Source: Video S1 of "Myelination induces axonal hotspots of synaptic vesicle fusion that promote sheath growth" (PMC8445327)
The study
The authors image synaptic vesicle fusion in single neurons of living zebrafish larvae and ask how it relates to the myelination of their axons in the spinal cord.

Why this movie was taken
It is part of the basic description of the reporter in a control reticulospinal neuron at 4 days post-fertilization, when myelination is ongoing (myelin is not shown). The neuron expresses SypHy, synaptophysin fused to four pH-sensitive pHluorins, which is quenched inside acidic vesicles and fluoresces when the pH is neutralized on exocytosis. Some SypHy sits on the plasma membrane, so the cell's outline is visible throughout. Top panel: raw fluorescence (F). Bottom panel: the same field as ΔF/F, the proportional change in fluorescence. Both are in false colour. The long horizontal process is the main axon; the thinner processes above it are collateral branches, which contain presynaptic terminals. Arrowheads, where shown, are the authors' annotations. Larvae were paralysed and imaged by confocal microscopy at about 1 Hz. Clock in min:sec; it reads 00:00 again in the last, annotated frame. Scale bar 5 µm.

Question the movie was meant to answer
Where and when, if at all, does SypHy fluorescence change along this neuron?

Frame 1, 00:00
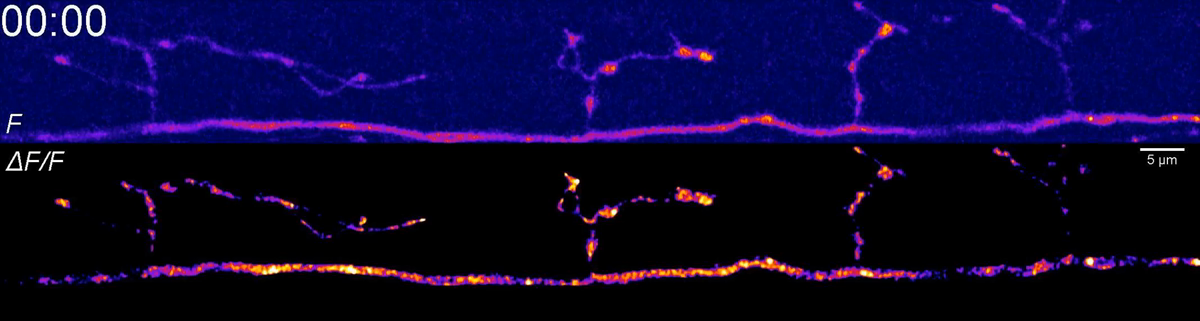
A reticulospinal neuron, with its cell body in the hindbrain, sends its main axon down the spinal cord to carry descending motor commands, and thin collaterals leave that axon to contact spinal neurons. Four collateral arbors are in view, and several carry swellings rich in SypHy, probably presynaptic boutons where vesicles and surface reporter are concentrated. The main axon is evenly outlined by SypHy stranded on its membrane, with a few brighter spots.

At a terminal, an action potential opens calcium channels, and calcium triggers SNARE-driven fusion. The vesicle lumen, held acidic by the proton pump, then meets neutral extracellular fluid, so pHluorin brightens within milliseconds. Endocytosis and reacidification dim it again over seconds or longer, so a frame every second or two can catch the event. The recording asks whether fusion is confined to collateral boutons or also occurs along the axon shaft, which oligodendrocytes are myelinating at this age. Paralysis blocks the muscle, and should leave central firing possible.

For now the neuron gives no evidence of a discrete fusion event. ΔF/F is raised along the whole axon and the collaterals at once, which probably means that surface SypHy is bright relative to the reference level used for ΔF/F, not that vesicles are fusing everywhere. Bright raw fluorescence likewise shows where reporter is abundant, not where it is being released.

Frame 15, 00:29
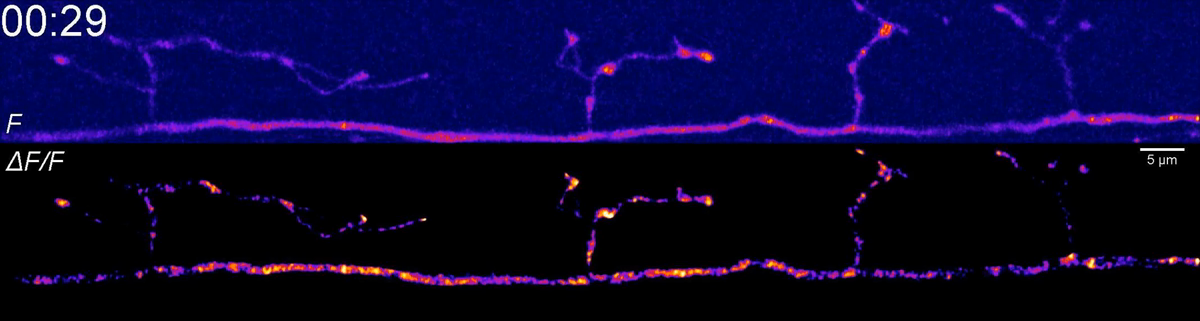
The neuron stays close to rest for these 29 seconds, with no discrete, sustained SypHy rise that would clearly mark a burst of vesicle fusion. Bright ΔF/F specks on the axon and collaterals come and go, so they cannot be told from noise. The largest bouton of the third collateral keeps its strong raw signal without a jump, which fits a stable store of reporter.

The clearest trend is a gentle dimming of ΔF/F along the third collateral and the neighbouring axon. Dimming that is shared by boutons and shaft probably reflects bleaching of surface SypHy; slow retrieval into acidic vesicles is possible but would be expected mainly where vesicles had recently fused.

Where the fourth collateral leaves the axon, the membrane looks somewhat brighter at the end. This could be the start of fusion on the axon itself, but it must persist or grow to count.

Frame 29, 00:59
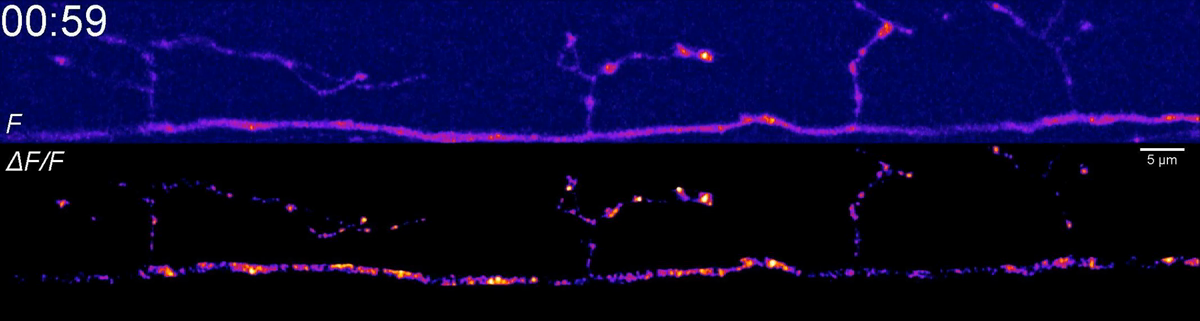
The tip bouton of the second collateral now gives the first convincing sign of vesicle fusion. Its SypHy signal jumps at about 00:44 and stays high to 00:59, in both raw fluorescence and ΔF/F, while neighbouring boutons show no matching rise. Vesicles there have probably fused, and the persistence suggests that the exposed SypHy was not promptly retrieved and reacidified, or that fusion continued. If an action potential invaded the whole arbor, the silence of the other boutons would reflect differing release probability; spontaneous local fusion would look the same.

The main axon also shows a possible site beside the base of the first collateral, where a patch strengthens from 00:55 and is visible in raw signal too. It could be fusion on the shaft, but needs to last longer. Some shaft points are carried along the axon: one runs about 4 µm from near the second collateral toward the first between 00:40 and 00:53. A bright point can therefore be moving reporter cargo, so fusion needs a sudden rise that stays in place.

The brightening at the fourth collateral's branch point did not grow, which weakens that earlier candidate. Dimming elsewhere continues, consistent with bleaching.

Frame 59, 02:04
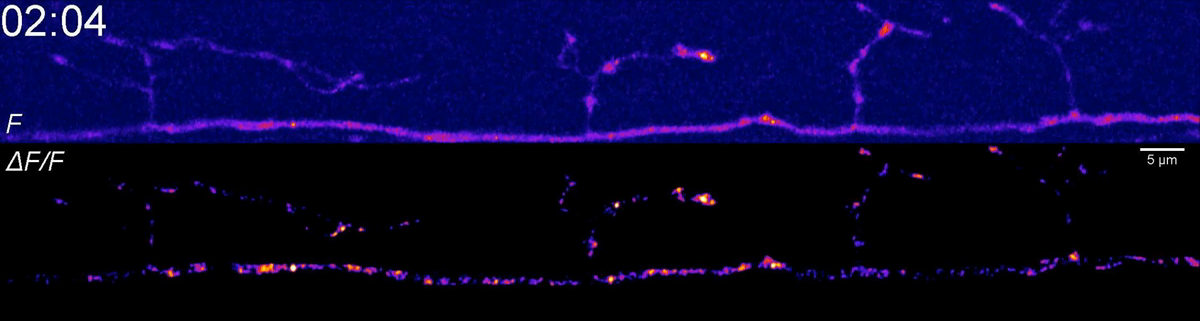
The tip bouton of the second collateral keeps its raised SypHy signal throughout this interval, so its fused-vesicle reporter has now stayed exposed for about 80 seconds. A single fusion followed by prompt endocytosis and reacidification should have faded sooner. Probably retrieval is slow, fused reporter lingers on the bouton membrane, or further vesicles keep fusing there; the frames cannot separate these. Most other boutons stay quiet, so release remains local to this terminal.

The third collateral is meanwhile extending a fine side twig from its largest bouton. The twig lengthens steadily from about 3 to 6 µm, at 2–3 µm per minute, as a filopodium or young branch would. The ΔF/F rise at 01:42–01:53 lies near its advancing end, so it partly reports SypHy-bearing membrane entering empty space and is weak evidence for fusion.

On the shaft, the patch beside the first collateral's base faded within about 20 seconds. A stronger compact spot, about 19 µm farther along, appears by 01:19, holds its place for some 40 seconds and then slips about 2 µm back. Brief fusion could start it, but its movement suggests that the reporter then travels in a discrete packet. The fourth collateral's branch point brightens again at 02:04 in both signals, reviving that candidate if it lasts.

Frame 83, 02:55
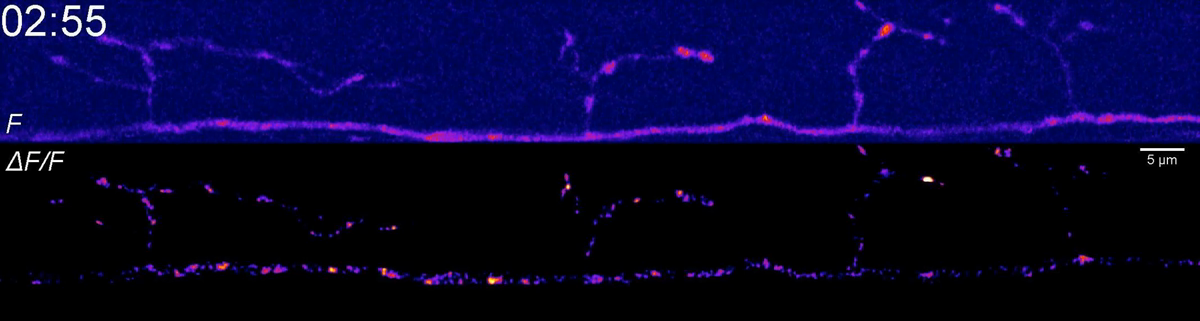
The tip bouton of the second collateral is now recovering from its fusion episode. Its SypHy stays high to about 02:21, falls through 02:38 and is near baseline in ΔF/F by 02:55, while the bouton beside it keeps its raw brightness, so bleaching or a focus shift alone is unlikely. Endocytosis and reacidification have probably re-quenched the reporter, although spread of SypHy along the membrane could contribute. The signal was up for nearly two minutes, far longer than one quickly retrieved vesicle would give, so repeated fusion probably held it there.

The third collateral's side twig keeps growing, to about 8 µm, and carries the next bright signal within it. At 02:30 a compact spot nearly doubles in raw brightness about 5 µm from the parent bouton, while the thinner tip advances beyond it. Fusion inside the growing twig is plausible and could add membrane to it, but cargo arriving from the bouton would look similar. By 02:55 the spot is starting to shift back toward the bouton, so it marks a mobile packet of reporter more than a settled terminal.

The first collateral's upper stem is modestly raised from 02:12, an uncertain candidate. The fourth collateral's base and the axon shaft flicker without a lasting local rise, so shaft fusion remains unproven.

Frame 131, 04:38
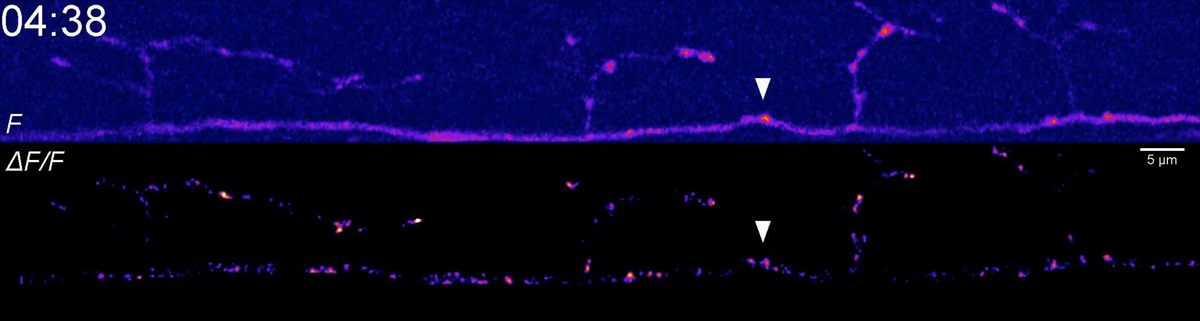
The neuron now fuses vesicles on its main axon, outside any collateral, giving the shaft event that earlier notes could not establish. At 03:17, SypHy roughly doubles within one frame at the bend before the third collateral, in raw signal and ΔF/F. It stays high to about 04:00, then falls to near baseline by 04:25. A fast rise and slower decay fit exocytosis followed by endocytosis and reacidification, with some membrane spread possible. The authors' arrowhead still marks this site at 04:38, after most of the signal has gone.

A swelling on the second collateral's stem, also marked by the authors, brightens in the same frame about 20 µm away and recovers sooner, by about 03:51. Two rises within about 2 seconds make shared firing more likely than two independent fusions, yet the axon between them shows no matching rise, so release is local. That reporter-rich bend may hold a vesicle cluster, but whether myelin covers it is not shown.

The third collateral's side twig reaches about 9–10 µm by 03:35 and then withdraws to about 7 µm, while its bright spot slides back toward the bouton: exploration rather than stable growth. On the first collateral's long branch, one late spot holds its place from 04:00 and may be fusion; others travel along the far twig.

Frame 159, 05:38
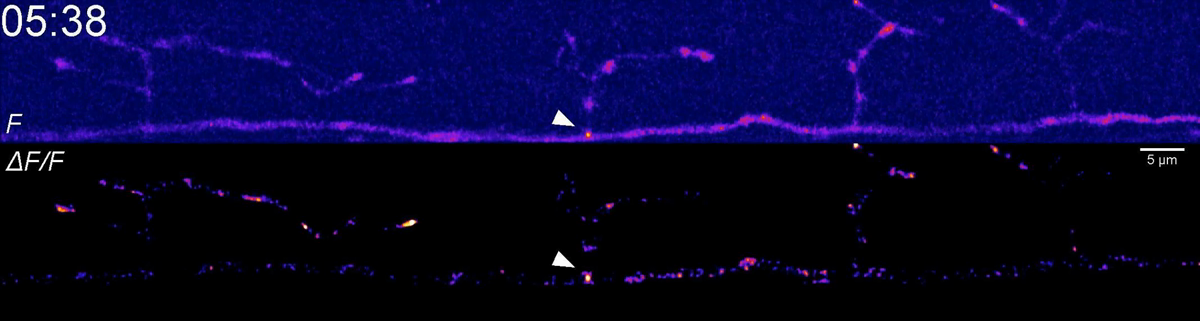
The neuron now fuses vesicles on its axon a second time, at the junction where the second collateral leaves. SypHy there is near baseline at 05:23, more than doubles within a few seconds and is still high at 05:38, in both raw signal and ΔF/F, where the authors' new arrowhead points. The signal stays compact, with the axon on either side showing no matching jump, so release is local and retrieval has not yet caught up. In another reticulospinal axon of this study, a collateral leaves from a gap between two sheaths, so this membrane may also be free of myelin, but that is not shown here.

The earlier bend brightens again, but gradually from about 05:00, and by 05:29 the brighter point lies about 2 µm short of it. Reuse of the site is possible, though moving reporter fits the slow rise and the shift. On the axon just past the second collateral, one point runs about 7 µm in 15 seconds around 05:00, a speed typical of carried vesicles, so the shifting points there are better read as traffic than as fusion.

A bouton at the third collateral's top brightens from about 05:03 and persists, probably another fusion site, though it lies at the field edge. The first collateral's far tip has stayed raised for a minute, but that branch keeps changing shape, so movement could contribute.

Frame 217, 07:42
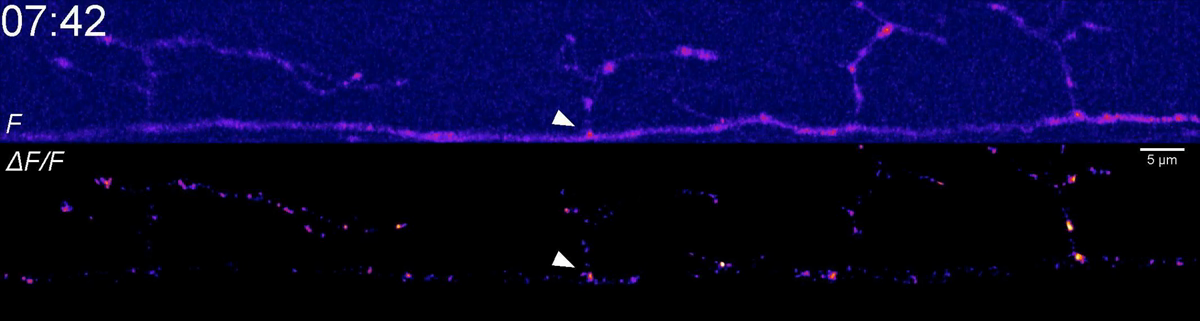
The axon clears SypHy slowly from the second collateral's junction, and a new process sprouts from it near the bend. The junction's signal declines gradually from 06:18 but is still clearly above its pre-event level at 07:42. A ΔF/F rise at 07:20 comes from the spot shifting about half a micrometre into the collateral's stem, with no new raw jump, so a second fusion there is not supported. One event with slow retrieval, lasting over two minutes, fits better.

Just before the bend, a compact SypHy spot appears about 1 µm off the axon's edge by 06:48, strong in both signals. A fine process then extends past it, to about 7 µm by 07:42, at several micrometres per minute. The neuron is probably sending out a filopodium; fusion supplying its membrane is attractive but is not shown. The third collateral's side twig also pushes out again, to about 10 µm near 07:00, before shortening.

On the fourth collateral's stem, two compact spots appear by 07:20. The lower one slides about 2 µm down and reaches the axon by 07:40. The rest of the stem brightens only slightly, so these are mainly mobile packets of reporter, perhaps after local fusion, and focus is a small part of it. The bend itself and the third collateral's top bouton have quietened.

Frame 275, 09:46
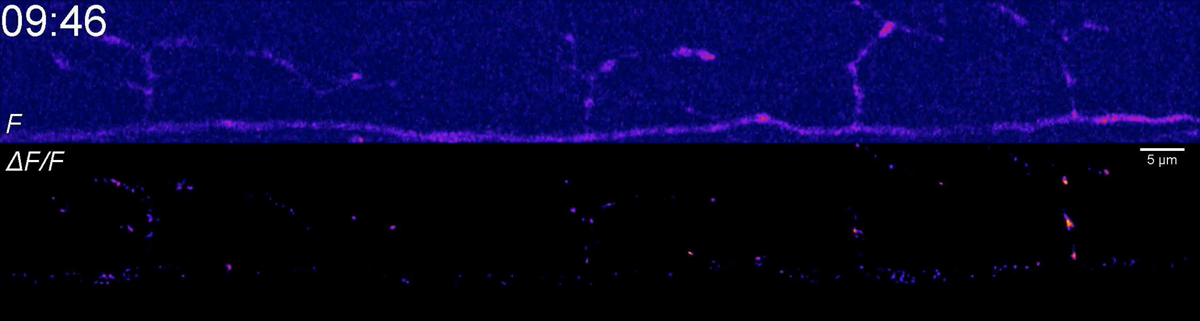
The neuron now fuses vesicles within its first collateral, at two separate sites. At 07:59, SypHy jumps in the same frame partway up the stem, where a fine side branch leaves, and at that branch's tip bouton about 10 µm away. Both rises are clear in raw signal and ΔF/F, and the authors' arrowhead marks the stem site. The stem site is faint by 08:44 and near baseline by 09:05; the bouton holds until 08:25, then falls quickly. This resembles the axon bend's time course, consistent with similar endocytosis and reacidification. The branch between them stays quiet, so the sites released separately, and onset within about 2 seconds favours shared firing.

The process near the bend keeps growing, reaching about 11 µm by 08:30, with a faint spot shifting along it, and then shortens to about 8 µm by 09:46. Extension followed by withdrawal fits an exploring filopodium.

Elsewhere the second collateral's junction returns to baseline by about 08:20. A bright shaft spot just past the third collateral shifts about 2 µm around 08:15 and is soon lost, so it is probably cargo. At the fourth collateral's base a spot persists, and from 09:01 another leaves it and climbs about 4 µm up the stem, which shows reporter passing between axon and collateral.

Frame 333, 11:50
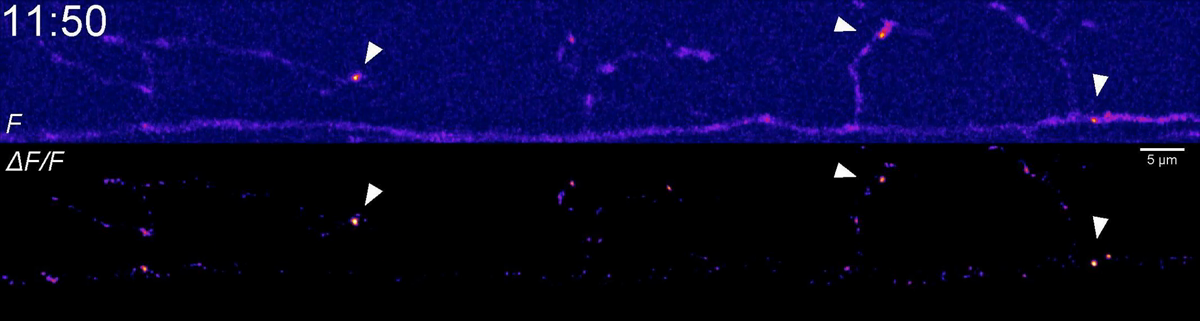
The neuron fuses vesicles in two collaterals in turn, then at two places on its main axon at once. SypHy jumps at the far bouton of the first collateral at 09:48, and just below the third collateral's top bouton at 10:07, in both signals. They are 19 seconds apart, so one shared volley does not explain the pair.

Neither collateral has recovered by 11:50. The first collateral's bouton fades only slowly, suggesting slow retrieval or repeated fusion. On the third collateral, a second spot appears about 1 µm up, at the lower edge of the bouton, by 10:37 and replaces the first; the stem swelling below also brightens until about 11:15. Fused SypHy is probably spreading or moving to both sides, although new fusion next door could contribute. The bouton stays well above its earlier level.

At 11:31, compact rises appear in the same frame at the first collateral's base and on the axon just past the fourth collateral's base, about 110 µm apart. The authors' arrowhead marks only the second. Shared firing could trigger both; the time resolution cannot prove it. Both persist at 11:50, too recent to show recovery.

The first collateral's stem brightens again where its side branch leaves, at 09:57 and about 11:05, perhaps repeated release. On the fourth collateral's stem, spots keep moving up and down over several micrometres.

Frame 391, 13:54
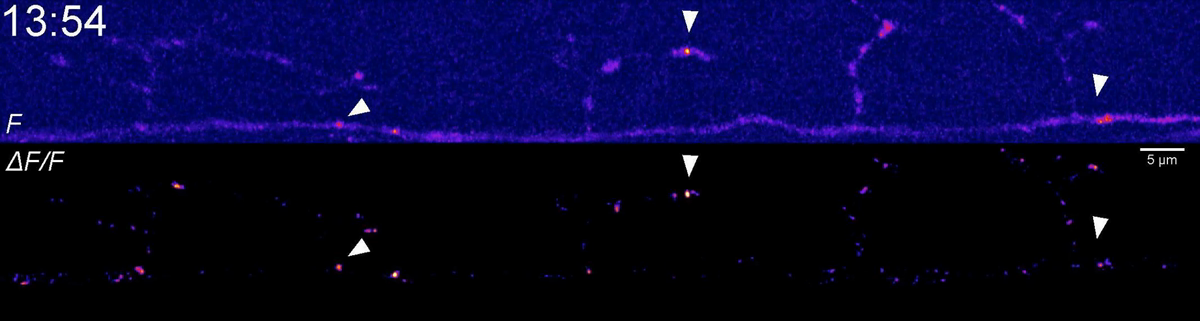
The axon shaft is now the most active part of the neuron, and its bright spots visibly travel. At 12:11, SypHy jumps in both signals on the axon between the first and second collaterals, away from either branch point, so shaft fusion is not limited to junctions. The spot stays put for about 50 seconds, then shifts about 1.4 µm at 13:02–13:05 and remains there to 13:54. A second spot, first seen about 6 µm further along at 12:32, runs back to within about 2 µm of it, pauses until 13:08, then runs out about 8 µm and turns back. The spot at the first collateral's base drifts about 3 µm along the axon, pauses, and returns past the base. These are single packets followed frame to frame, not fusions in turn. They are probably endocytosed, still neutral vesicles; a mobile patch of surface SypHy is possible. In cultured hippocampal axons, recycling vesicles also move between sites in short bouts in both directions (PMC7578807).

Past the fourth collateral's base, the marked spot stays bright throughout, shifting by 1–1.5 µm, so this site has not recovered.

The second collateral jumps at 13:13 in a swelling about 2.4 µm short of the tip bouton that released in the first minutes, and stays raised. A bouton on the fourth collateral's side branch rises at 12:03 and is down by about 12:55, probably another event, while the first collateral's far bouton finally recovers by about 13:40.

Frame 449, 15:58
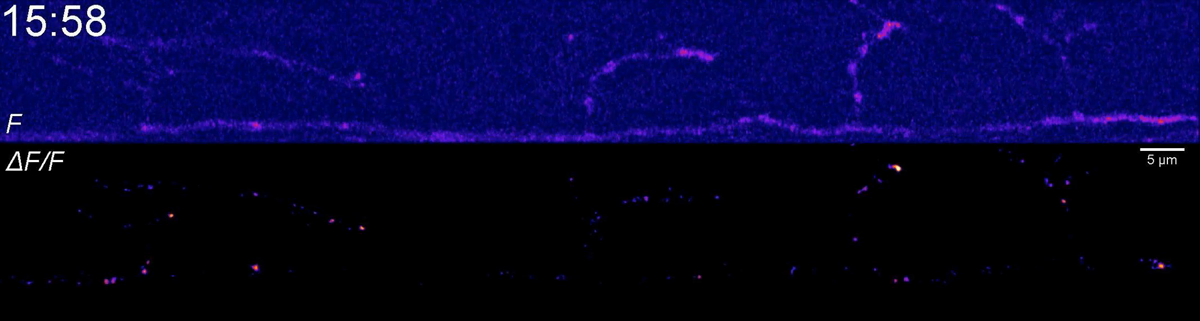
The axon redistributes the SypHy exposed on its shaft, so the spots go by moving as well as by retrieval. Between the first and second collaterals, the marked spot stays in place to about 14:36, then breaks into fainter spots that leave in opposite directions. Its neighbour sets off at about 14:17, passes the marked site and stops about 15 µm back toward the first collateral by 14:34, nearly 1 µm per second. The two spots that lie 5–10 µm back at 14:56 are these travelling packets, not new fusions. Such movement fits motor-driven vesicles better than spread along the membrane, but it does not show whether they are later reacidified.

Beyond the fourth collateral, the marked spot persists from the earlier interval, wandering within about 2 µm, and is lost only at about 15:36. It has lasted some four minutes as one continuing signal, so its brighter moments do not show reuse. A spot about 7 µm further along appears by 15:43 and is too new to judge.

The second collateral's swelling recovers by about 14:00, and at 15:26 its tip region brightens in both signals and fades within about 30 seconds, probably a further release. The first collateral's long branch carries a bright spot that shifts along it from about 14:10, so this is probably transport. The third collateral's top bouton rises late in ΔF/F, without a matching raw rise.

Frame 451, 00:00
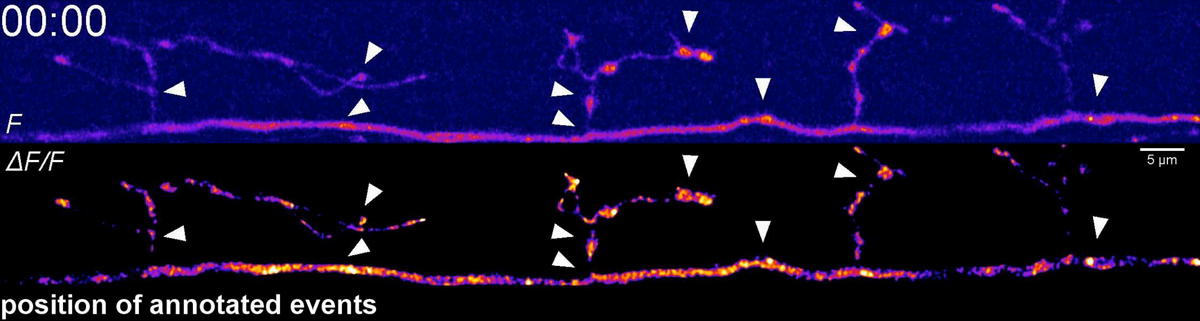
The recording ends with the neuron still showing raised SypHy on the axon beyond the fourth collateral, in both signals to 16:00, too briefly to show recovery. The third collateral's top bouton is raised only weakly in ΔF/F and not in raw signal, so it is no more than a candidate.

The last frame returns to the start as a map, so its bright outline is not a final wave of fusion. SypHy was far brighter then, before bleaching, and that probably lifts ΔF/F along the whole cell.

The authors mark nine positions: five in collaterals (stems and boutons) and four on the main axon (the second collateral's junction, the bend, and the shaft between the first two collaterals and past the fourth). The neuron therefore releases locally, at differing times, from axon and terminals alike. Some sites, such as the bend, began rich in SypHy, but the first collateral's stem was faint, so surface abundance alone does not predict fusion. The map is selective: the early rise at the second collateral's tip bouton, the first collateral's side-branch bouton and its base are unmarked, although each jumped abruptly. The spots that travelled along the fourth collateral are unmarked too, which fits cargo movement. Without a myelin marker, whether the axonal sites touch myelin remains open.

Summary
The reticulospinal neuron carries SypHy in acidic vesicles and on its membrane. Fusion exposes the vesicle lumen to neutral fluid and brightens the reporter; endocytosis and reacidification, perhaps with spread along the membrane, dim it again. Over 16 minutes, the neuron brightened at discrete sites and at different times. The second collateral's tip bouton rose at 00:44 for nearly two minutes. The axon bend and the second collateral's stem rose together at 03:17, and that collateral's junction with the axon at 05:25. The first collateral's stem and a side-branch bouton followed together at 07:59, its far bouton at 09:48 and the third collateral's top at 10:07. The first collateral's base and the axon past the fourth rose together at 11:31, and the shaft between the first two collaterals at 12:11. Recovery took from about half a minute to four minutes. Some bright spots then travelled along the axon, and fine processes grew and withdrew. Meanwhile the whole outline dimmed, probably through bleaching of surface SypHy.

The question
SypHy rises locally and intermittently, both in collaterals and along the main axon, including shaft well away from any branch point. The movie shows this clearly: 02:04 shows a bouton, 05:38 an axonal junction, 11:50 two collaterals and the axon, 12:11 the shaft between collaterals, and the closing map nine marked sites, four on the axon. Not every bright spot is a fusion: several are packets of reporter that move, as at 12:32–15:00. The movie only partly identifies the process. Sudden rises in both signals followed by decay fit vesicle fusion and retrieval, but no block of exocytosis is shown; in earlier work, tetanus toxin reduced SypHy events in reticulospinal collaterals (PMC4906267), and trapping retrieved SypHy revealed exocytic sites along these axons (PMC6739339). It cannot show whether axonal sites touch myelin or how common they are in other neurons.

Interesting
First, compact shaft spots travel in both directions, pausing, reversing and running up to about 15 µm at nearly 1 µm per second. They may be retrieved vesicles shared between release sites before reacidification, as in the mobile vesicle pool of hippocampal axons (PMC7578807). I am confident of the movement, less so of its cargo. Acid quenching of surface SypHy and blocking reacidification would test it.

Second, three pairs of distant sites rose in the same 2-second frame (03:17, 07:59 and 11:31), the last about 110 µm apart, while most terminals stayed quiet. Shared firing with low release probability is the likely cause; confidence is moderate. Faster imaging with a calcium reporter, with and without tetrodotoxin, would help.

Third, recovery differs: the second collateral's stem clears in about 35 seconds, while the first collateral's far bouton takes nearly four minutes. Retrieval may differ by site, or fusion may repeat; I am confident of the difference, not of its cause.

Fourth, a filopodium-like process sprouted beside a bright spot near the bend at 06:48, reached about 11 µm and withdrew, and the third collateral's twig behaved similarly. Local fusion might feed such growth, but one case cannot show it; confidence is low. A membrane marker imaged with SypHy in more axons would test this.

